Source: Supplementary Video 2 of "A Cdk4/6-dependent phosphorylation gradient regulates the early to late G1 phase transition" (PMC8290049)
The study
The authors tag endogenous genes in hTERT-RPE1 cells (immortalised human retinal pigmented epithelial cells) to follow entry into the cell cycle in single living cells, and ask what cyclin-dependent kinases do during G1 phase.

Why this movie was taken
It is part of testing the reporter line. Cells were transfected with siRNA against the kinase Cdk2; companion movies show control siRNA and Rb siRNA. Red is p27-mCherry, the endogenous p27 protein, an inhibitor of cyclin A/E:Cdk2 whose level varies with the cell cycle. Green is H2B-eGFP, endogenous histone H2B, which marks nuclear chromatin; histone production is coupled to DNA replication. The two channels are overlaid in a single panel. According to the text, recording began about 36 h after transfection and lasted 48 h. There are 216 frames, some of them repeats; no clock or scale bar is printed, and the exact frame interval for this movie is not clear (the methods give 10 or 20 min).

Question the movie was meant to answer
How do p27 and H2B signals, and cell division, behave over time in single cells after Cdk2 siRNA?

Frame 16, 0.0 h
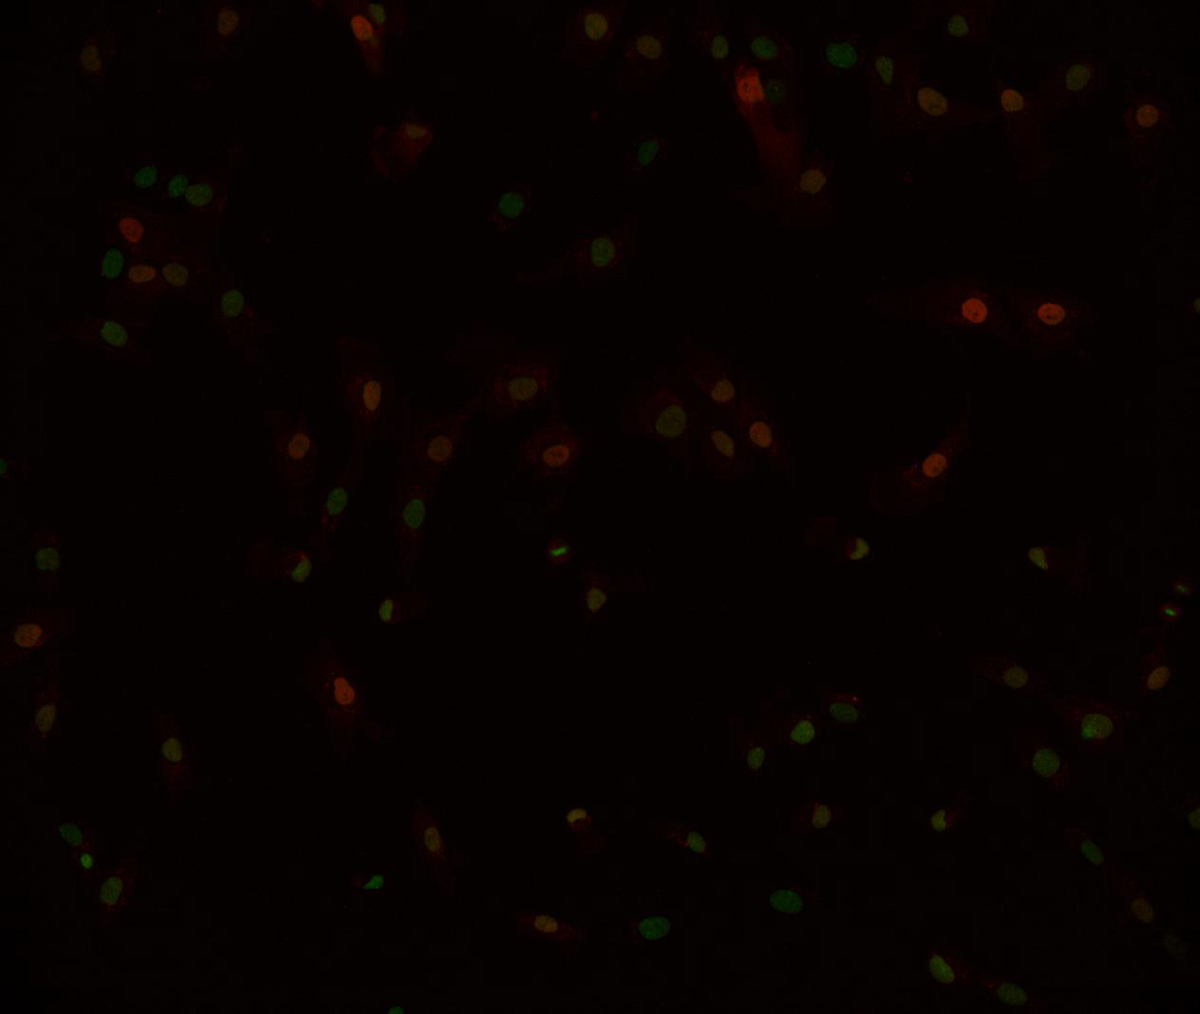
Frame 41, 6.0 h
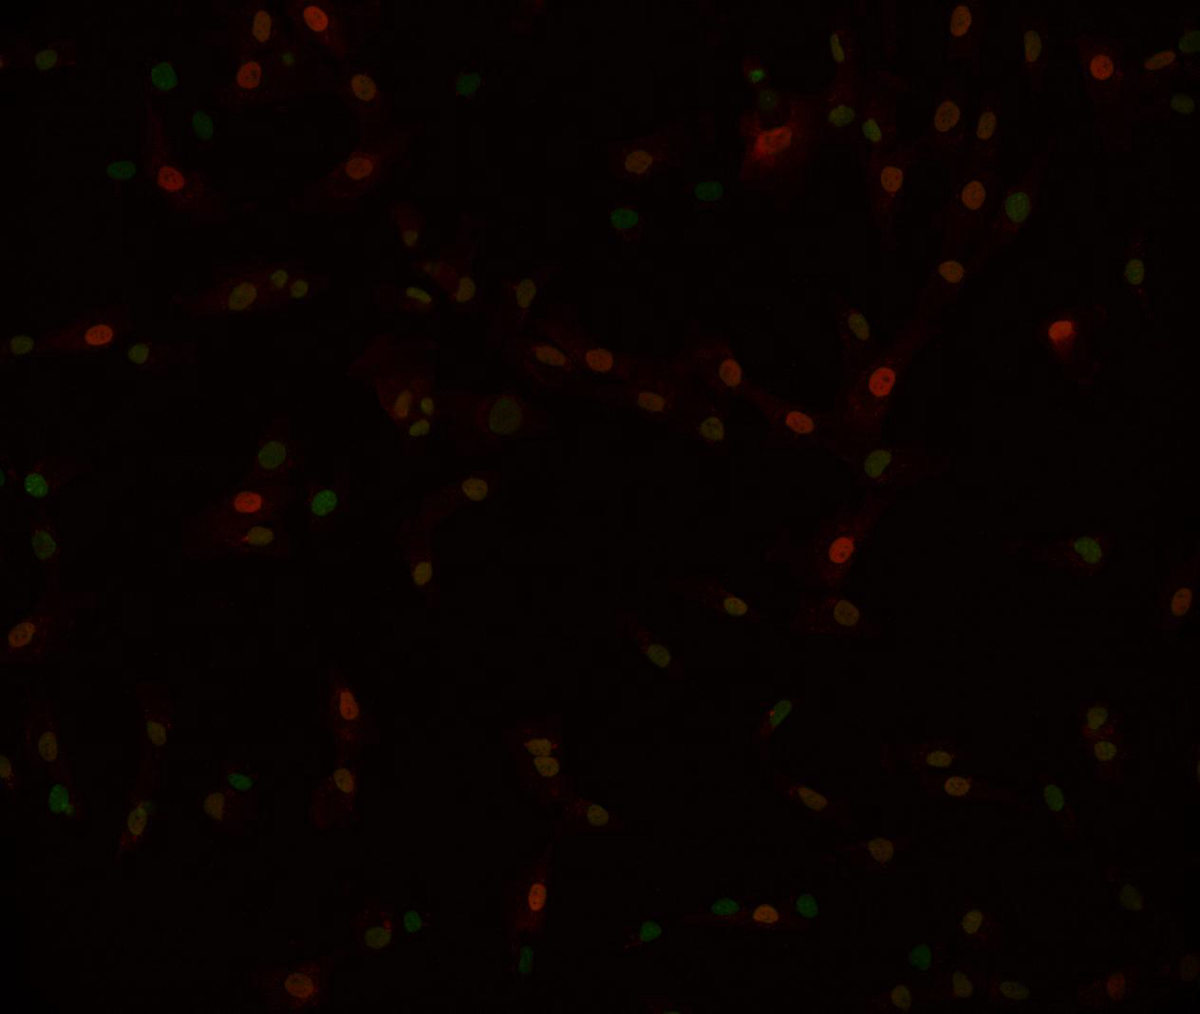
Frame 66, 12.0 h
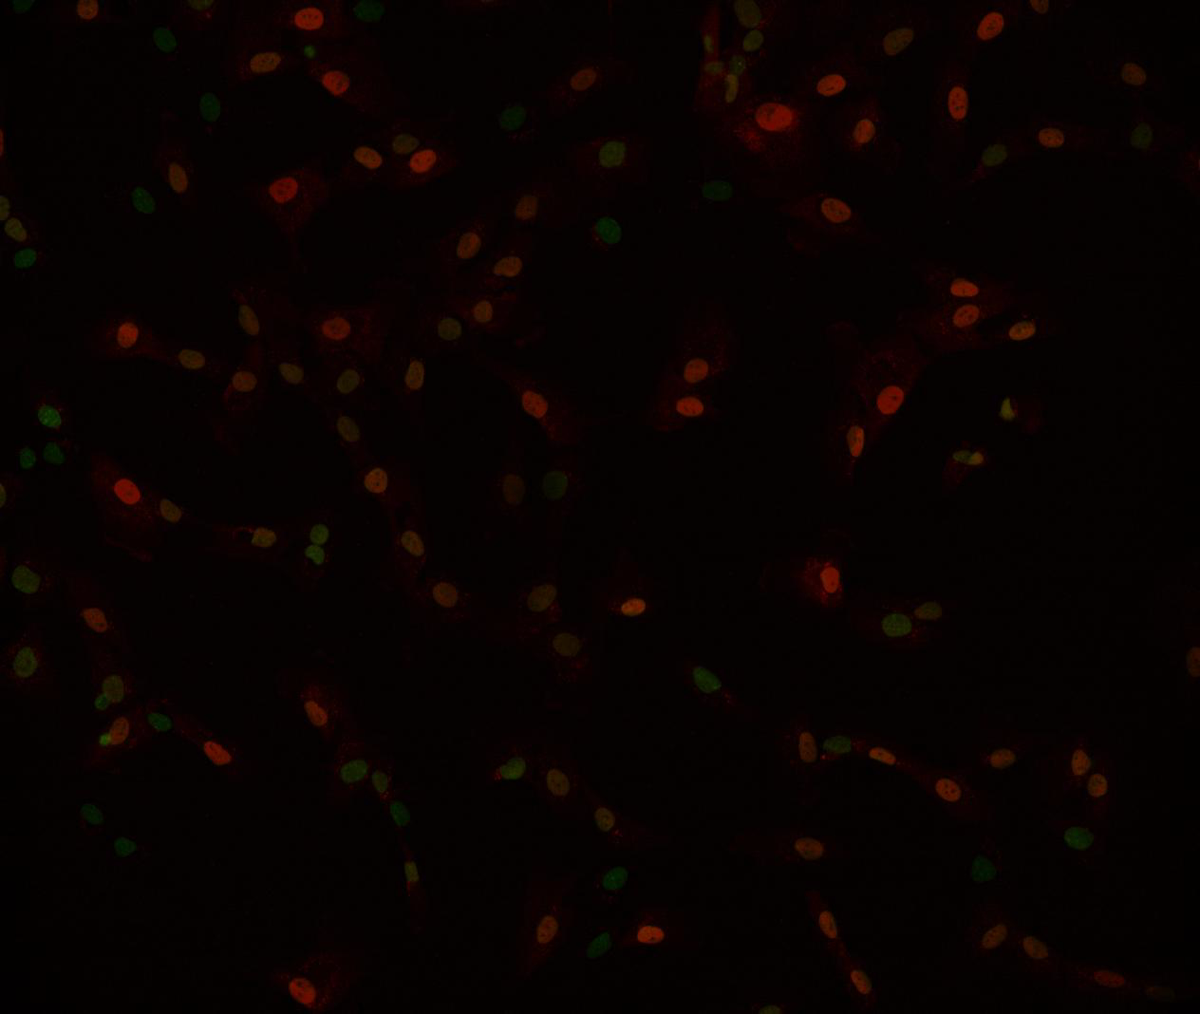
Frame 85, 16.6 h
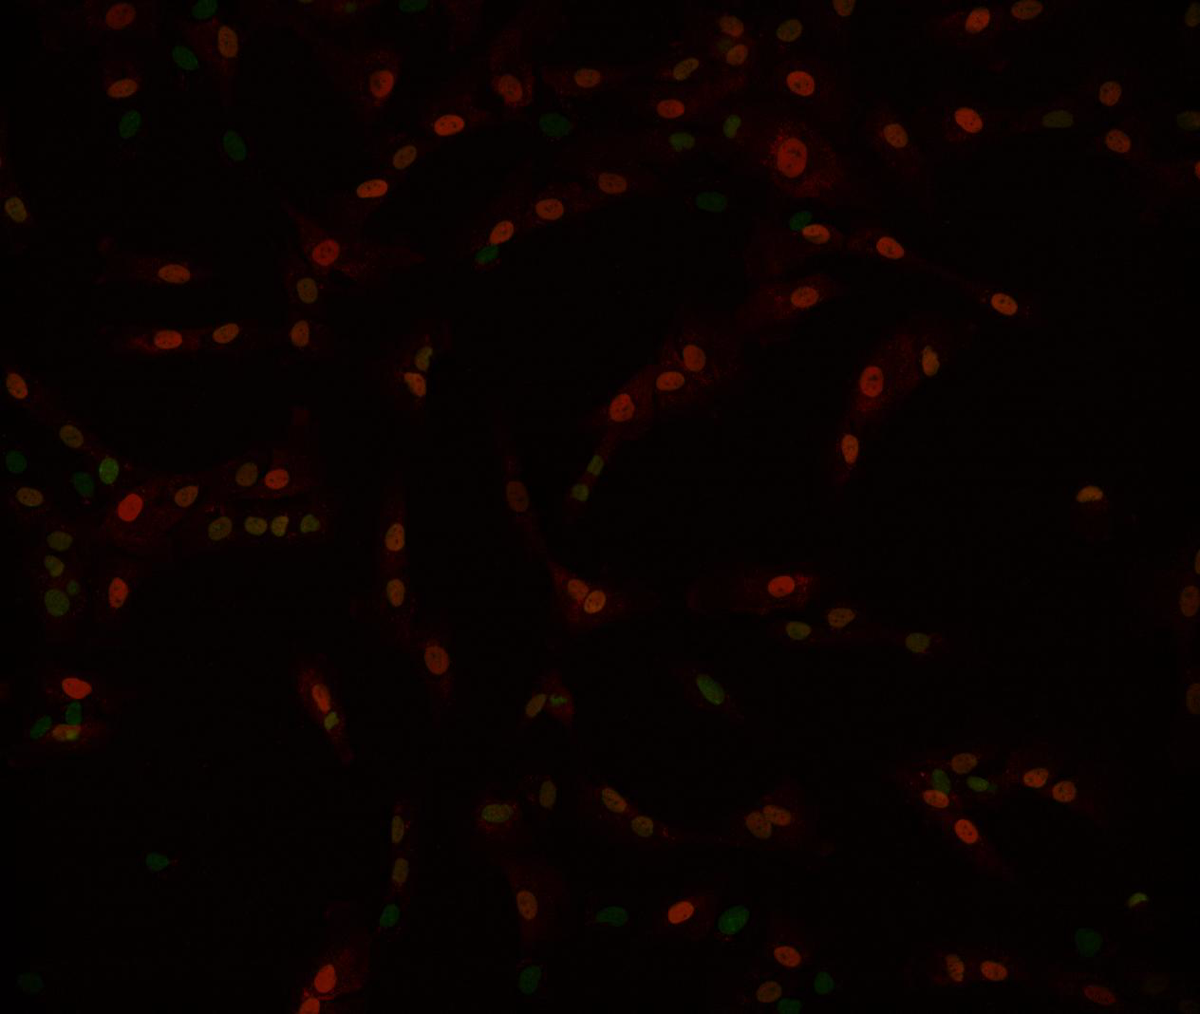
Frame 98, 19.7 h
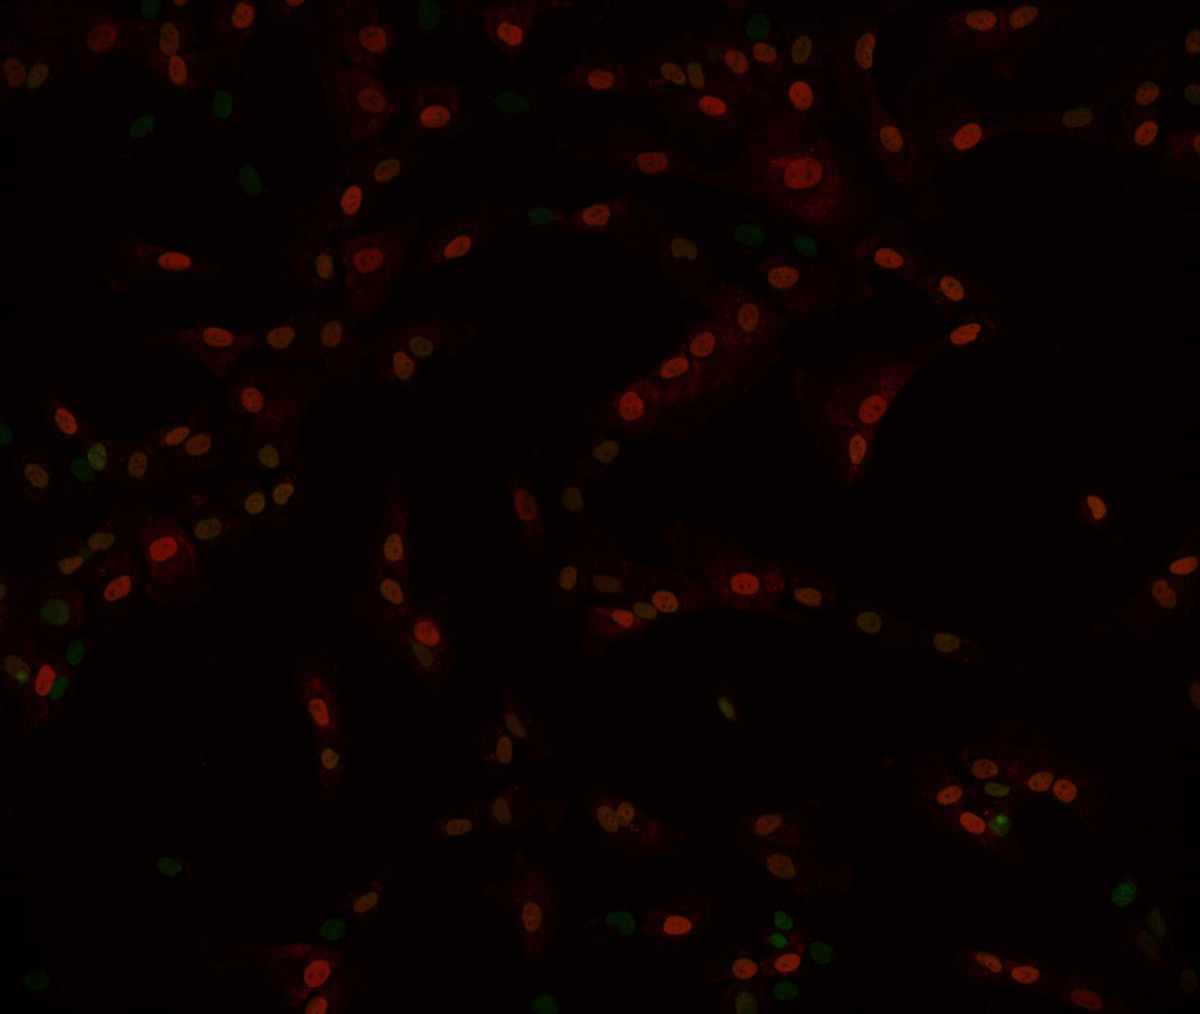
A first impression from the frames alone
Nuclei with no visible p27 persist for up to two days, and these cells also stop dividing. Seen: these nuclei carry H2B, never gain visible nuclear p27 and pass this state to daughters (divisions at about 4, 9.6, 12.7-13.4, 19.2 and 19.9 h). After about 20 h they no longer divide. A real S or G2 state would not last this long, so a missing or silenced tag is likely. Inference: untagged p27 may rise unseen, making these an internal autofluorescence control. Alternatively they truly lack p27; their arrest would then show that Cdk2 loss stops cells without p27. The two readings have opposite consequences for the mechanism.

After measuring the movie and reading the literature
Some reporter cells never show the p27 tag
About one in seven cells in this reporter culture never shows the red p27 tag; such cells also exist and keep dividing in the control movies, yet stop dividing after Cdk2 siRNA, so they most likely lack a working tag rather than being in a special cell-cycle state.

No stain or genotype exists for these cells, so what follows shows a class of cells and how it behaves; why they lack red is inferred.

The paper says Cdk2 siRNA turns all populations p27-high. In the movie a minority does not. From frame 16 on, 12-17% of nuclei with ordinary H2B stay at the red background, with an almost empty gap above them by the second half of the movie (22). Their cytoplasm is dark too, apart from puncta, while that of their neighbours reddens (12, 21). None of 217 long tracks lay between the classes. My linker disfavoured red jumps, so I looked at all eight null tracks with brief red readings: each was overlap by a red cell or debris, or an identity swap (40, 41).

Null cells divided 12-13 times in frames 5-101 and not once afterwards, when 18-19 divisions were expected at their earlier rate (23, 28, 29, 41, 43). Red cells went from 36-37 to four. At the red late rate fewer than one null division was expected, so the movie cannot show whether null cells arrest more or less completely than the rest.

The controls settle part of the first reader's question. The same class forms about 15% of the control-siRNA culture late on and gives at least 20 clear mitoses there in frames 101-216; it makes up 6-9% of the Rb-siRNA culture from frame 67, with about seven (12, 42). So it is neither made by Cdk2 loss nor an arrested state. It is nearly missing from the Palbociclib movie (at most 3 of about 80), which suggests that cultures differ.

The best explanation is a heritable tag-negative subpopulation, by admixture, allele loss or silencing. The supplement indicates heterozygous clones (16, 19), so untagged p27 is probably still made, though unseen. True absence of p27 is less likely, and only then would the halt say anything about whether p27 is needed.

Against a simple reading: null cells took a somewhat larger share of early divisions (P 0.02-0.06), and their numbers rose faster than those of red cells in all three siRNA movies (24). Small counts and movement across the field edge could cause both. I claim neither.

The source paper does not report these cells. Its box plot of this experiment (S1I) has no values as low as theirs, and my measurements match it only without them (19, 36), which suggests exclusion but does not prove it.

What remains is modest: a built-in background control, and a warning that in this movie a p27-low gate would include about 14% of cells that do not report. Staining for total p27 and genotyping sorted null cells would decide the cause.

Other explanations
1. True lack of p27 (both alleles lost in editing). About 8%. Fits the pixels equally, and the faster early growth in 3 of 3 siRNA movies would fit it weakly (small starting counts, open field edges). Against: heterozygous clones, parsimony. Needs a p27 stain; not possible here.
2. Long S/G2 or high-Cdk2 state with p27 degraded. About 2%. Against: H2B-bright control nuclei lie at 12-17, above the null band (9, 22); no exchange; persistence to 48 h through divisions.
3. Untransfected escapers. About 1%. Against: present in siCTRL; they stop.
4. Display cut-off, compression, bleed-through. About 4%. Compression could round weak red to background, and null means below this display's floor; against: gap and red neighbours in the same plane.
For the halt itself, crowding is unlikely: null cells divide in the denser siCTRL field, 400 nuclei (42). Medium depletion or a common late slow-down in this well cannot be tested.

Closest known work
Nearest opened: PMC8290049 (source). Same: p27-mCherry rise and arrest after Cdk2 siRNA. Different: does not mention null cells. PMC8490506 (opened, keyword passages only): endogenous EGFP-p27/mCherry-Ki67 melanoma cells, sorted into quiescent and cycling; no tag-negative lineage in the passages seen. PMC10226222 (opened, keyword search gave no match): tagging in RPE1. Not opened, search text only: PMC12346671 (knock-in pools sorted by fluorescence), PMC2816653 (CDK2 siRNA, G1 accumulation in breast cancer cells). That tagged cultures can contain tag-negative cells is general knowledge. Left as new: only that this line's movies contain such cells, 12-17% in the Cdk2-siRNA movie, and that they stop too. My eight searches (25-27, 33, 34, 37, 38 and variants) found no report of it.

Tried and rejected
Slow cell-cycle state; bleed-through; repeated frames (none below the difference limit; identical frames with re-encoding noise not excluded). Re-expression: 8 of 8 departures were overlap or swap (40, 41). First mitosis detector merged debris and neighbours (13), so recounted on green (23); that count missed one null division (41). A looser siCTRL mitosis screen (36) let in weakly red cells and was replaced by a stricter one (42), which still flagged some interphase nuclei. Null cells escaping arrest longer or growing faster: P 0.02-0.06 and faster in 3 of 3 movies (24, 43), but not established because of one uncertain event, edge flow and small starting counts.

